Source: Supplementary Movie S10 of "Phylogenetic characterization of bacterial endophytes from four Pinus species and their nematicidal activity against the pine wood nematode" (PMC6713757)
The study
The authors isolate bacteria living inside the needles, stems and roots of four Pinus species in Korea, identify them by 16S rDNA, and test ethyl acetate extracts of their cultures in vitro on eggs, juveniles and adults of the pine wood nematode, Bursaphelenchus xylophilus.

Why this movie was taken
It is the Bacillus sp. (isolate EB 93) extract condition of the L3/L4 juvenile test. Extract was added to about 100 nematodes in water in a 96-well plate, to a final concentration of 1,000 ppm; the caption refers to 24 h after treatment. Companion movies show water, solvent (3% DMSO in methanol), abamectin (a commercial nematicide) and another bacterial extract. Single greyscale microscope view; no fluorescent marker is described. The paper gives an average L3/L4 length of 208 µm. 7 frames; the frame interval is not stated. Scale bar 100 µm.

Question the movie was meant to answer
What are the posture and movement of the juvenile nematodes after exposure to this extract?

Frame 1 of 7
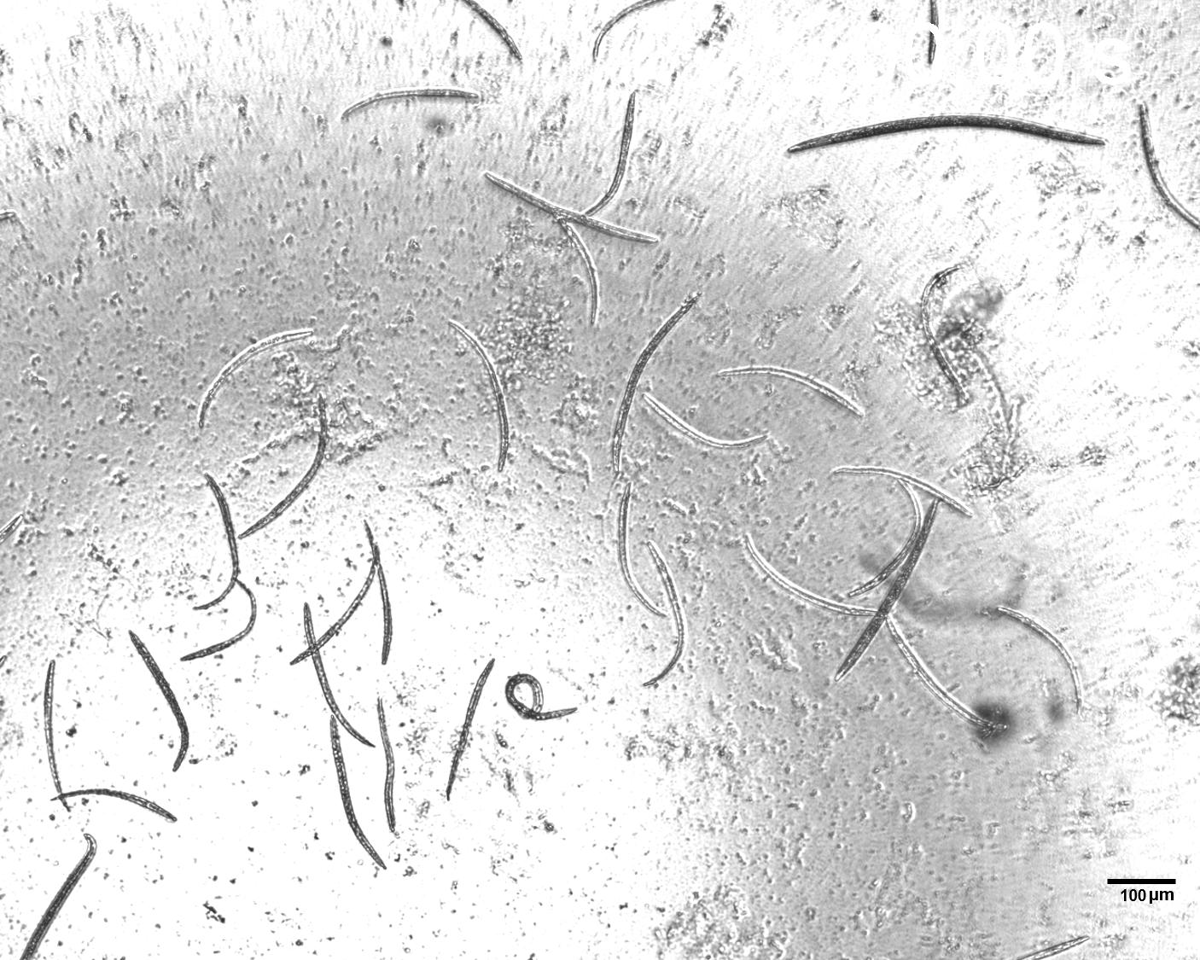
These are third- and fourth-stage juveniles of the pine wood nematode: 29 that can be followed end to end have a median length near 225 µm, close to the reported 208 µm mean, and one of about 480 µm is probably an older stage. Each worm is a pressurised tube, with a flexible cuticle over dorsal and ventral bands of longitudinal muscle. In C. elegans, excitatory cholinergic and inhibitory GABAergic motor neurons alternate contraction between the two bands (PMC7986531), and passing this along the body sends the bends that drive swimming. The experiment asks whether compounds in the Bacillus EB 93 extract stop this, by paralysing nerve or muscle or by killing the worm.

Most juveniles now lie straight or in a shallow single arc, whereas those in the water and solvent companion movies are mostly in S shapes, hooks and coils. Such extended postures suit bodies with little patterned muscle contraction, as in paralysis or death, though a single frame cannot separate these from rest. One juvenile is different: it has curled into a tight loop that crosses itself, which probably takes sustained contraction along one side and makes it the best candidate for a worm with working muscle. Most outlines look intact, with granular interiors. The exceptions are a thin body and a translucent ribbon embedded in granular debris, which are probably degraded worms or shed cuticle; nothing here says whether the extract caused that.

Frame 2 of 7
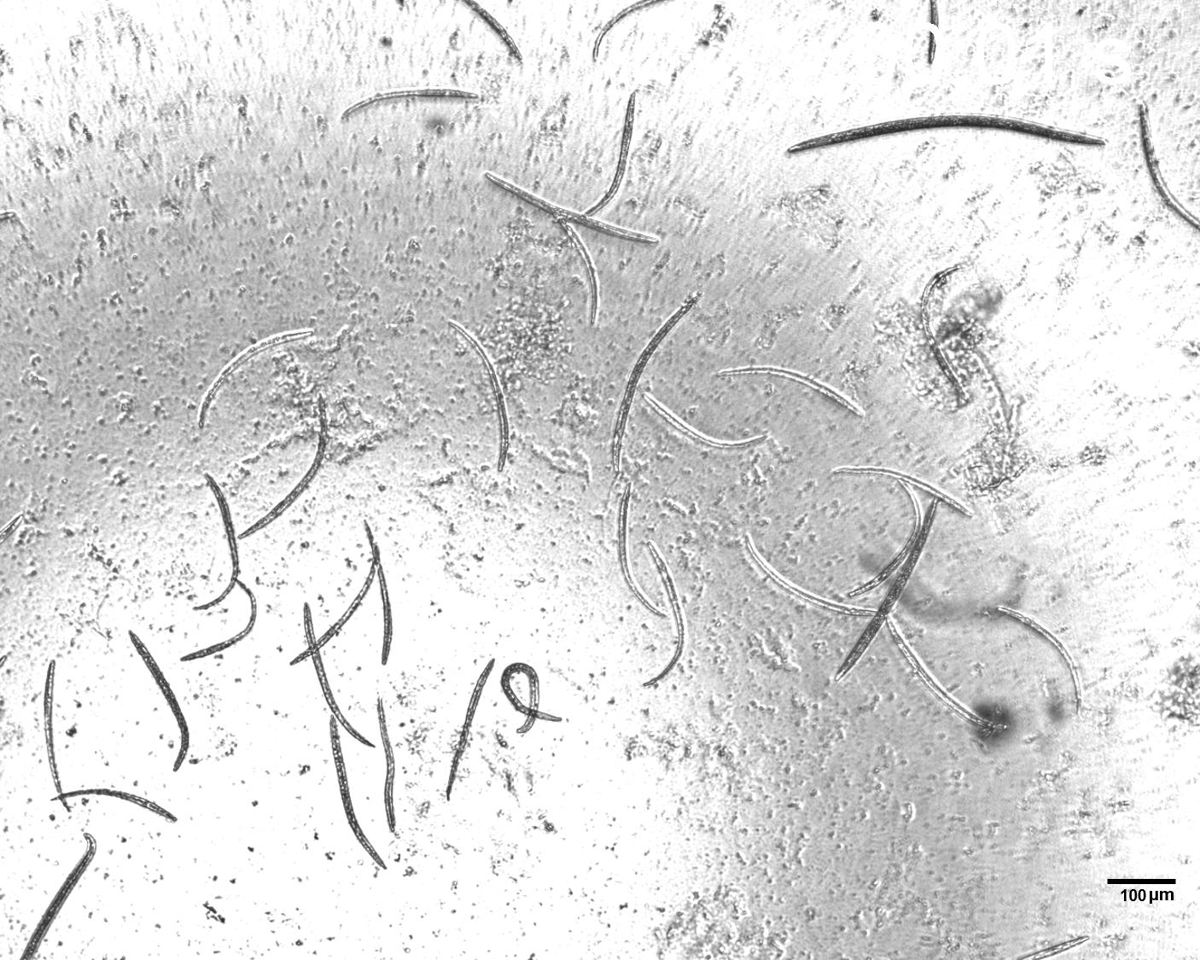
The curled juvenile is alive, with working nerve and muscle: within one second on the movie's clock its round loop has lengthened into a teardrop, and both body ends now project past the crossing, where before only one clearly did. The bend is now tightest at the far end of the loop, while the flanks have straightened. That probably means the muscle on the inner side eased along the flanks while staying short at the turn. Drift would carry the worm without reshaping it, and the straight juvenile and debris beside it have not moved, so this supports the earlier reading of active contraction.

The worm stays close to where it was, flexing without travelling. All the other juveniles keep the same posture and position to within about a micrometre, including those touching or crossing one another. In the water and solvent companion movies nearly every juvenile changes shape over the same one-second step, so this stillness is not the usual state. It fits paralysis or death in most of the group, though a single second cannot rule out a pause. The single mover could be less affected by the extract or only partly impaired.

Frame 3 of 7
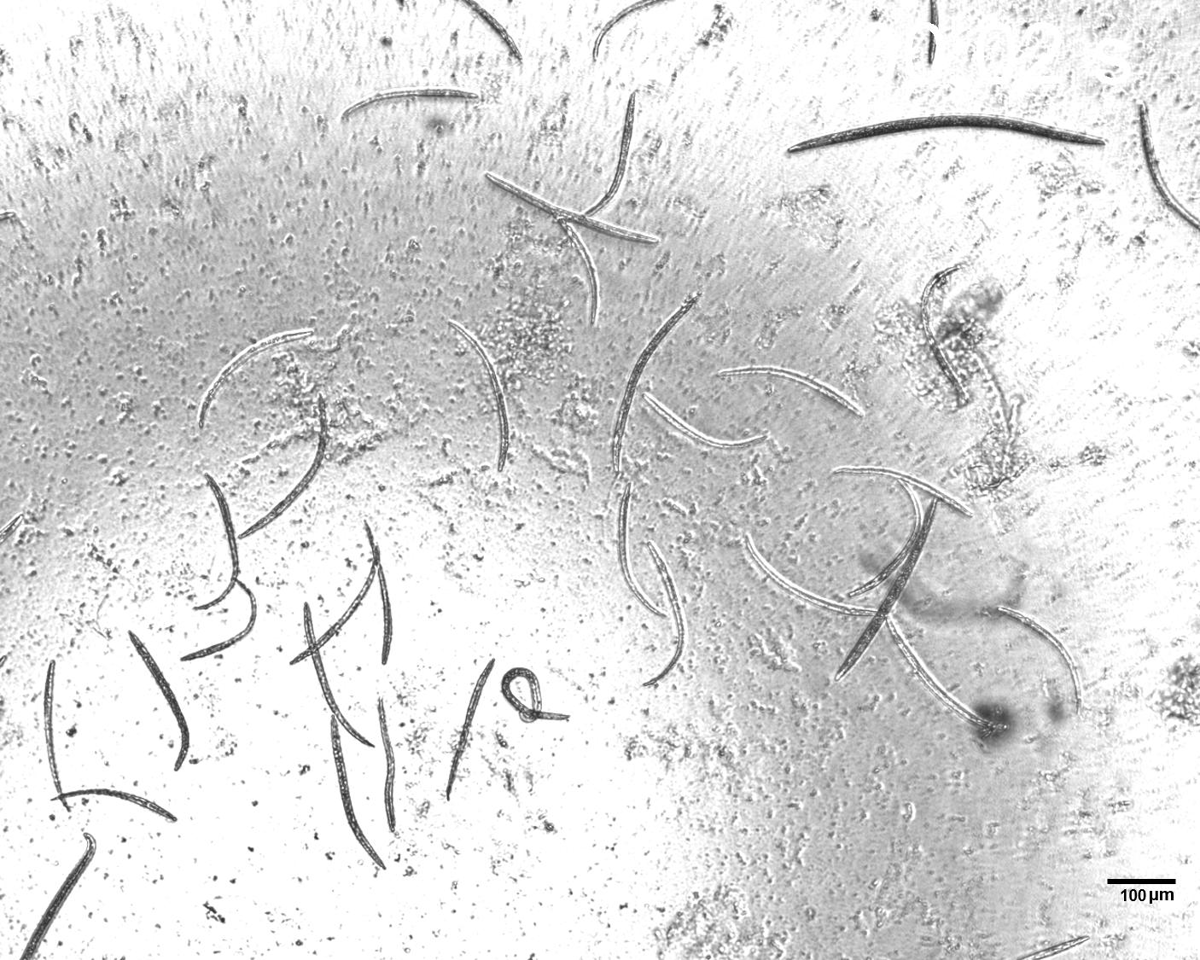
The looped juvenile is now bending one end sharply as well as holding its main loop, so its muscle still shortens in at least two parts of the body. The blunter end, which projected freely past the crossing, has curled back into a small hook beneath it. The hook appears to turn the same way as the loop, which would mean stronger contraction on the side already shortened, though overlap hides the tip. That end is probably the head, which in other nematodes can bend partly independently of the body. The tapered end has straightened and reaches slightly farther out, while the loop has become shorter.

This local, uneven flexing shows that the neuromuscular system is active. The worm makes no real progress, but whether waves travel along it cannot be judged at one view per second: C. elegans has been recorded undulating in liquid about once a second (PMC7986531), so a whole wave could pass between views. Coiling is no sign of damage by itself either, since juveniles in the water and solvent movies also coil. The other juveniles again hold their postures, shifting by no more than about a micrometre, which strengthens the case for widespread immobility without distinguishing paralysis from death.

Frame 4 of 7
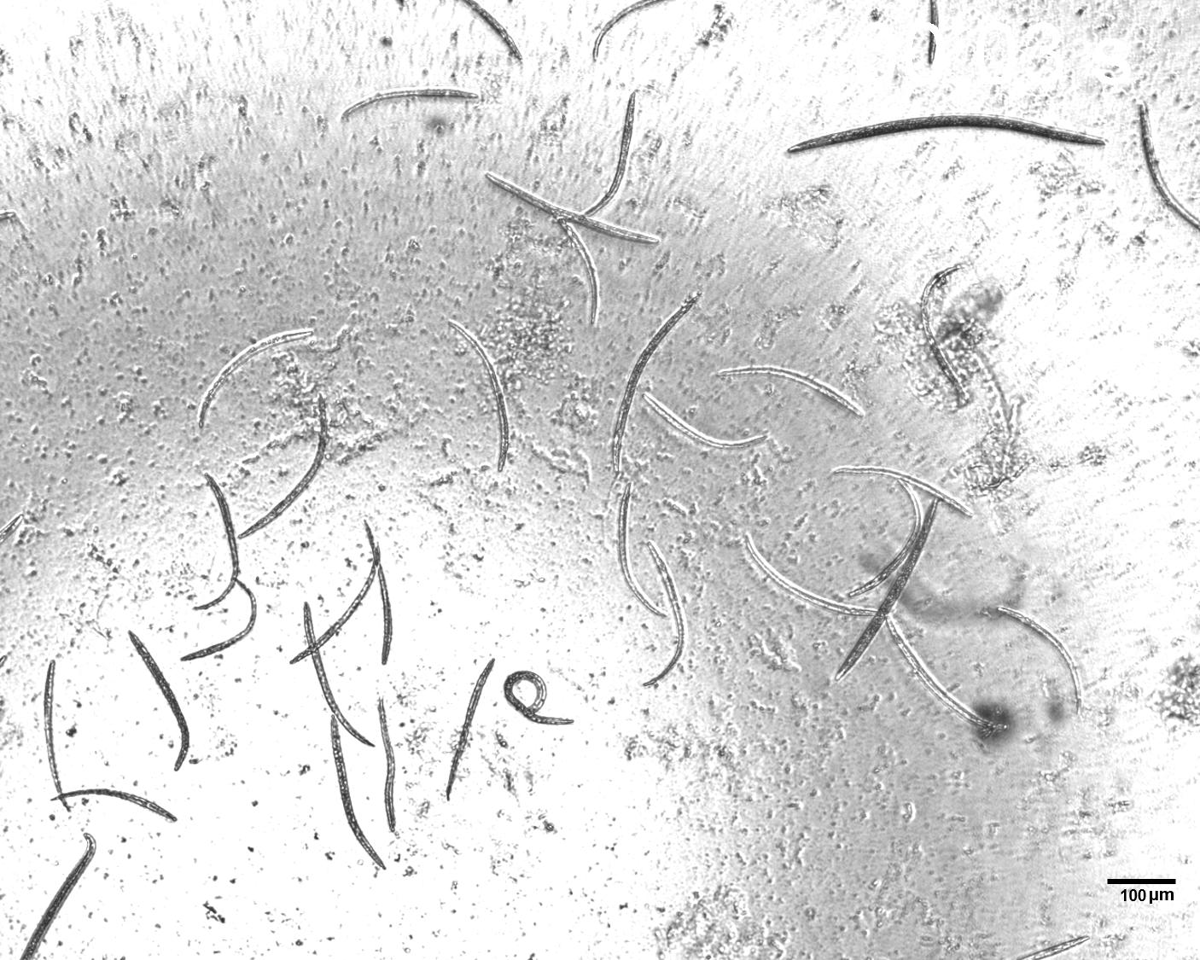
The looped juvenile has redistributed its bend: the teardrop has rounded into an even ring, so the flanks that had straightened are curved again. The tapered end now leaves the ring in a smooth arc turning the same way as the loop. Contraction along the inner side has probably spread more evenly, including toward that end. The small hook below the crossing is gone, so the blunt end has uncurled or been drawn in; its tip probably lies against or over the body, where overlap hides it.

The worm has been round, then drawn out, and is round again over three seconds, so its muscle tone keeps changing, while the main bend turns the same way in all four views. Swimming needs bends on alternate sides, but views a second apart could miss a switch between them. Persistent one-sided bending could reflect disturbed motor control, yet untreated juveniles in the companion movies coil just as tightly, so this does not reveal the extract's target.

The other juveniles remain fixed. Because nearly all solvent-treated juveniles bend visibly from one second to the next, ordinary brief rest is an unlikely explanation for so many, though paralysis and death still look alike.

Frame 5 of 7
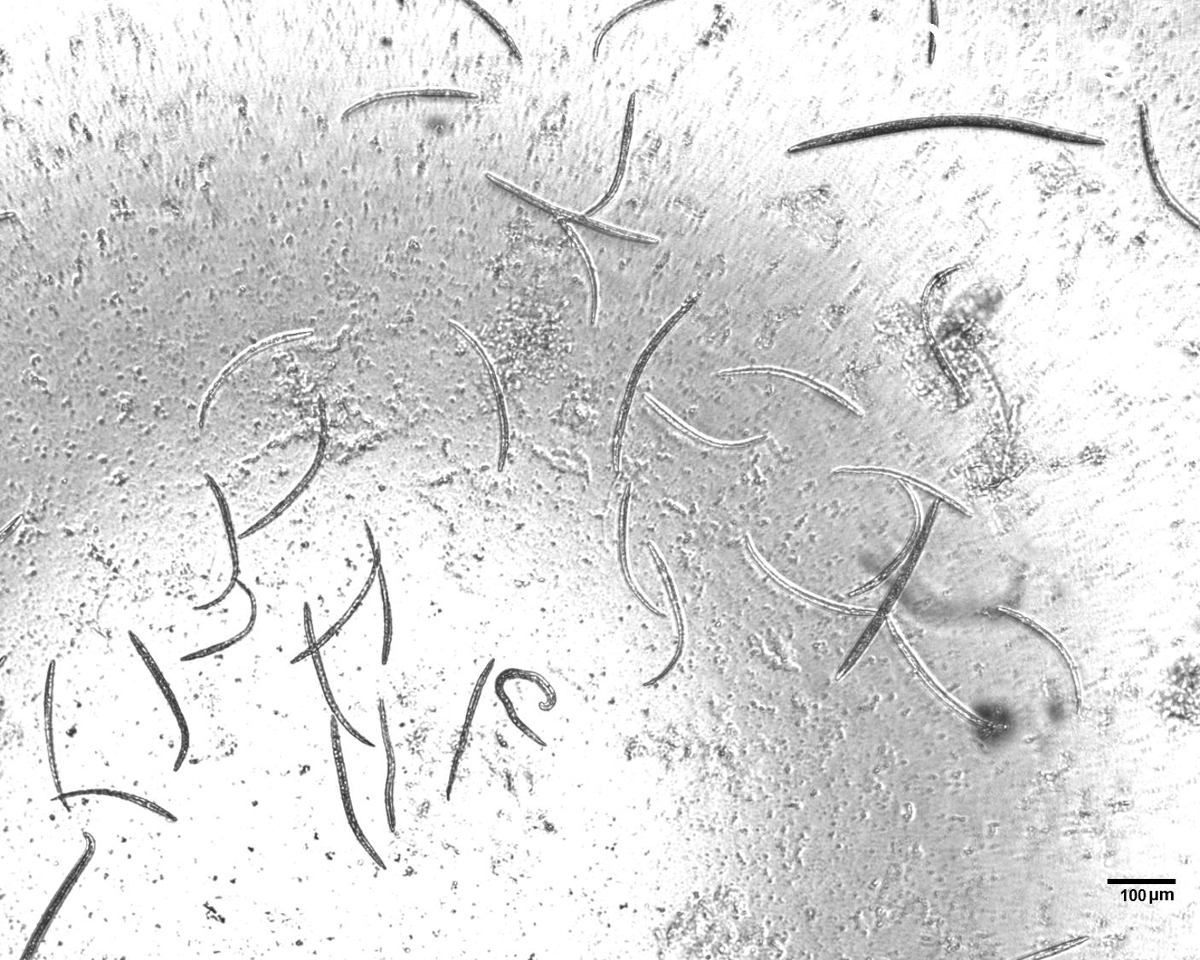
The active juvenile has opened its coil within one second, the largest change of posture so far. Its ends no longer cross: the tapered end has swung clear and straightened, leaving a broad arc through mid-body. Muscle on the inner side must have eased along much of the worm, helped by contraction on the outer side, by recoil of the pressurised cuticle, or both. Uncoiling alone cannot say which.

The blunt end, now in full view, is curled into a tight hook turning the same way as the main arc. That supports the earlier reading of the partly hidden hook, and shows strong local contraction there while the rear is relaxed. The worm can therefore release a coil and control its regions separately. It shows at most a faint counter-bend behind the arc and stays in the same place, but juveniles in the solvent movie can also flex near one spot for several seconds, so lack of travel alone is not impairment.

The other juveniles keep their shapes, including the straight neighbour. The free end of a thick worm at the field edge, and one end of a gently sinuous juvenile, have shifted by about 2 µm since the start. Shifts this small could be nudges from moving water and are not clear bending, so widespread immobility persists.

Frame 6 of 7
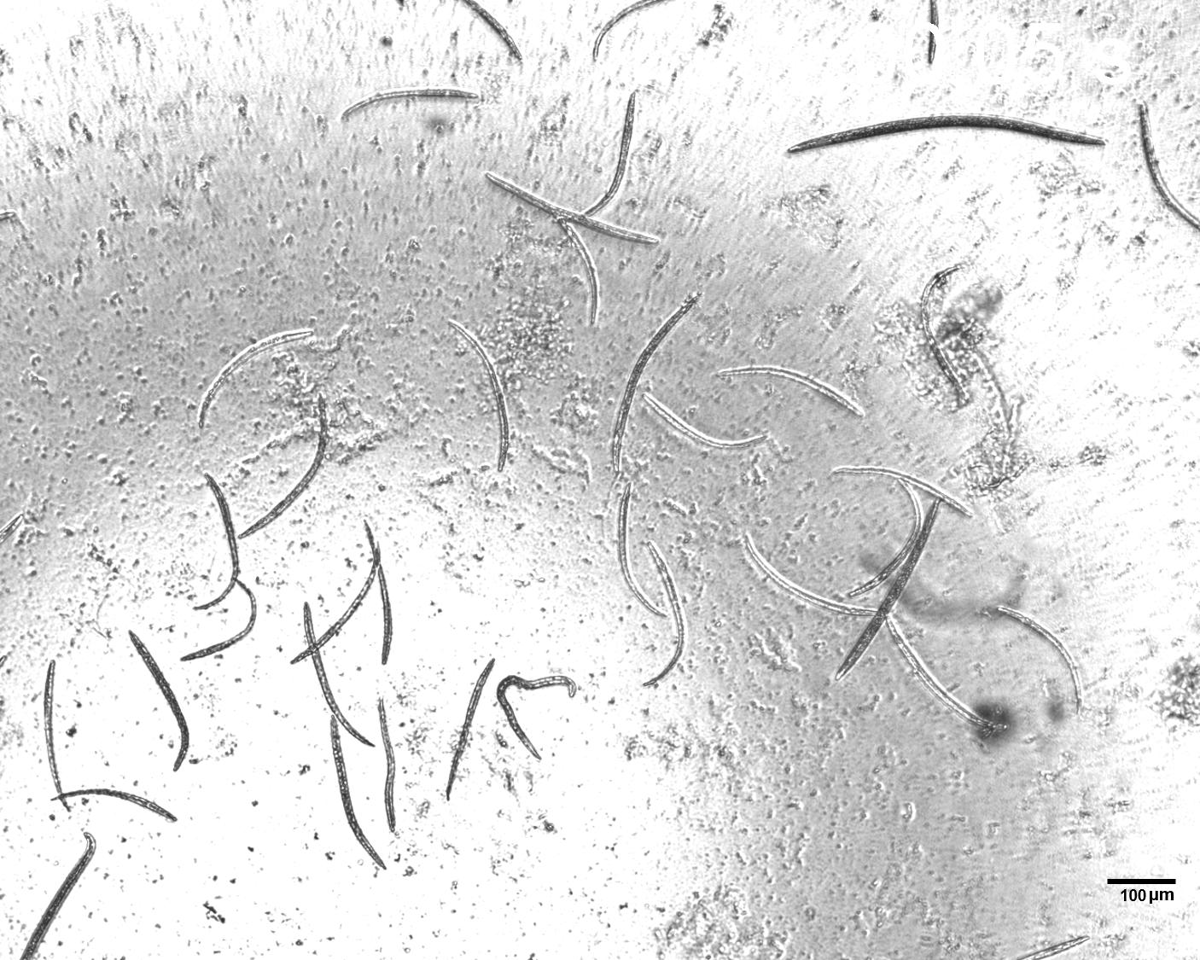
The active juvenile can contract muscle on both sides of its body: the stretch between its main arc and blunt end has gone from curving with the arc to bending slightly the other way. Recoil of the pressurised cuticle could straighten the body but should not carry it past straight. Muscle on the former outer side has therefore probably shortened there, answering the question left open when the coil opened. This weakens the earlier suggestion of one-sided motor control, since the worm can produce opposing bends.

The main arc has narrowed to a sharp mid-body turn, with the tapered rear straighter behind it, and the terminal hook has opened to roughly a right angle. The worm gains no clear ground. It is probably partway through an ordinary change of bend, but at one view per second the bends cannot be followed from place to place, so a travelling wave is neither shown nor excluded.

The other juveniles, including its straight neighbour, hold their postures. The extract condition thus contains at least one clear survivor among worms that are paralysed, dead or otherwise inactive.

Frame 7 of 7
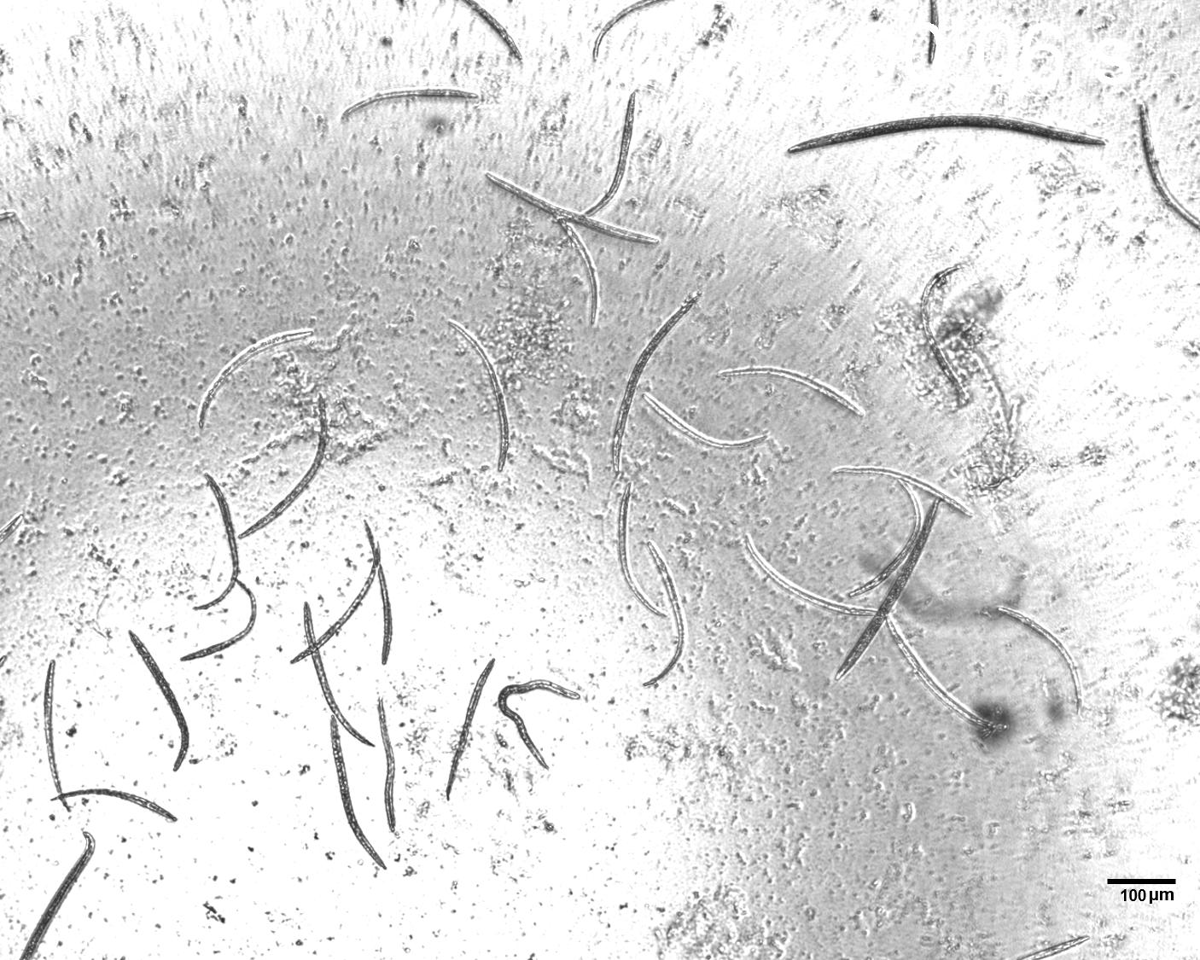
The active juvenile now holds several opposing bends at once, the nearest it has come to a swimming posture. Its blunt end has straightened out of the hook, and a broader bend in the same direction lies farther back. Next come the earlier counter-bend, the sharp mid-body turn and a new slight counter-bend behind that turn. Dorsal and ventral muscle must therefore be shortening alternately along much of the body, which further weakens the idea of one-sided motor control. Similar mixed bends are common in the water and solvent movies.

The bend nearest the blunt end now lies roughly 30 µm farther back than the hook did. The hook may have passed backward, as in forward swimming if the blunt end is the head, but it could equally have relaxed while another bend formed in the second between views. The mid-body turn lies about halfway along the worm in both views, and the worm gains little ground.

Every other juvenile in view has kept its posture for all six seconds, with shifts of only a few micrometres at most, while nearly all juveniles in the solvent movie thrash throughout. The solvent alone therefore does not explain the stillness. Paralysis and death remain unseparated; in other pine wood nematode tests, death is scored when straight worms stay still even after transfer to clean water (PMC6833073).

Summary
Pine wood nematode juveniles move by alternately shortening dorsal and ventral muscle against a pressurised, flexible cuticle; in C. elegans, cholinergic excitation and GABAergic inhibition set that alternation (PMC7986531). After exposure to the Bacillus EB 93 extract, nearly all worms in view stayed straight or gently arced through the six seconds from frame 1 to frame 7, shifting by a few micrometres at most. Most outlines look intact, though a thin body and a ribbon within granular debris look degraded. One juvenile kept working nerve and muscle. It held a one-sided coil that was round in frame 1, drawn out in frames 2–3 with its blunt end hooked in frame 3, and round again in frame 4. It uncoiled in frame 5, then bent slightly in the opposite direction in frame 6, which elastic recoil alone should not produce. By frame 7 it held several opposing bends, so both muscle sides were active, yet it gained little ground. One view per second is too sparse to give its bending rate.

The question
After exposure, the juveniles are overwhelmingly straight or shallowly arced and motionless; one coils, uncoils and flexes without travelling. The movie answers the posture and movement question clearly for the worms in view over six seconds. Frames 1 and 7 show the fixed postures of the group; frames 3, 4, 6 and 7 show the exception. In the water and solvent movies nearly every juvenile bends from second to second, so handling and solvent do not account for the stillness, within the limits of one field per condition. Paralysis, death and prolonged inactivity look alike here. The caption gives 61% dead and paralysed, yet only one of nearly 40 worms in view moves clearly. Some still worms may therefore be alive, or this field may not represent the well.

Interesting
The response in view looks nearly all-or-none: one juvenile flexes vigorously beside a motionless neighbour. It could be tolerant, less exposed or slower to succumb. I am confident of the contrast, not its cause. Tracking individuals over time and dose, then washing and touching them, would separate recovery from death.

The active worm coils and flexes much like solvent-treated juveniles, some of which also stay near one spot for six seconds, so nothing here shows that its coordination is impaired. Its mid-body turn stays about halfway along the body in frames 6–7, but a whole wave could pass between views. My confidence either way is low; high-speed curvature tracking against solvent controls would test it.

The still worms' extended posture also appears in the abamectin and Stenotrophomonas extract movies, so it does not identify a target. Their lack of tight coiling argues weakly against sustained one-sided contraction; neuromuscular block or metabolic failure remains possible. My confidence in any mechanism is low; viability dyes, body-length measurements and tests of acetylcholine and GABA drug responses would help.

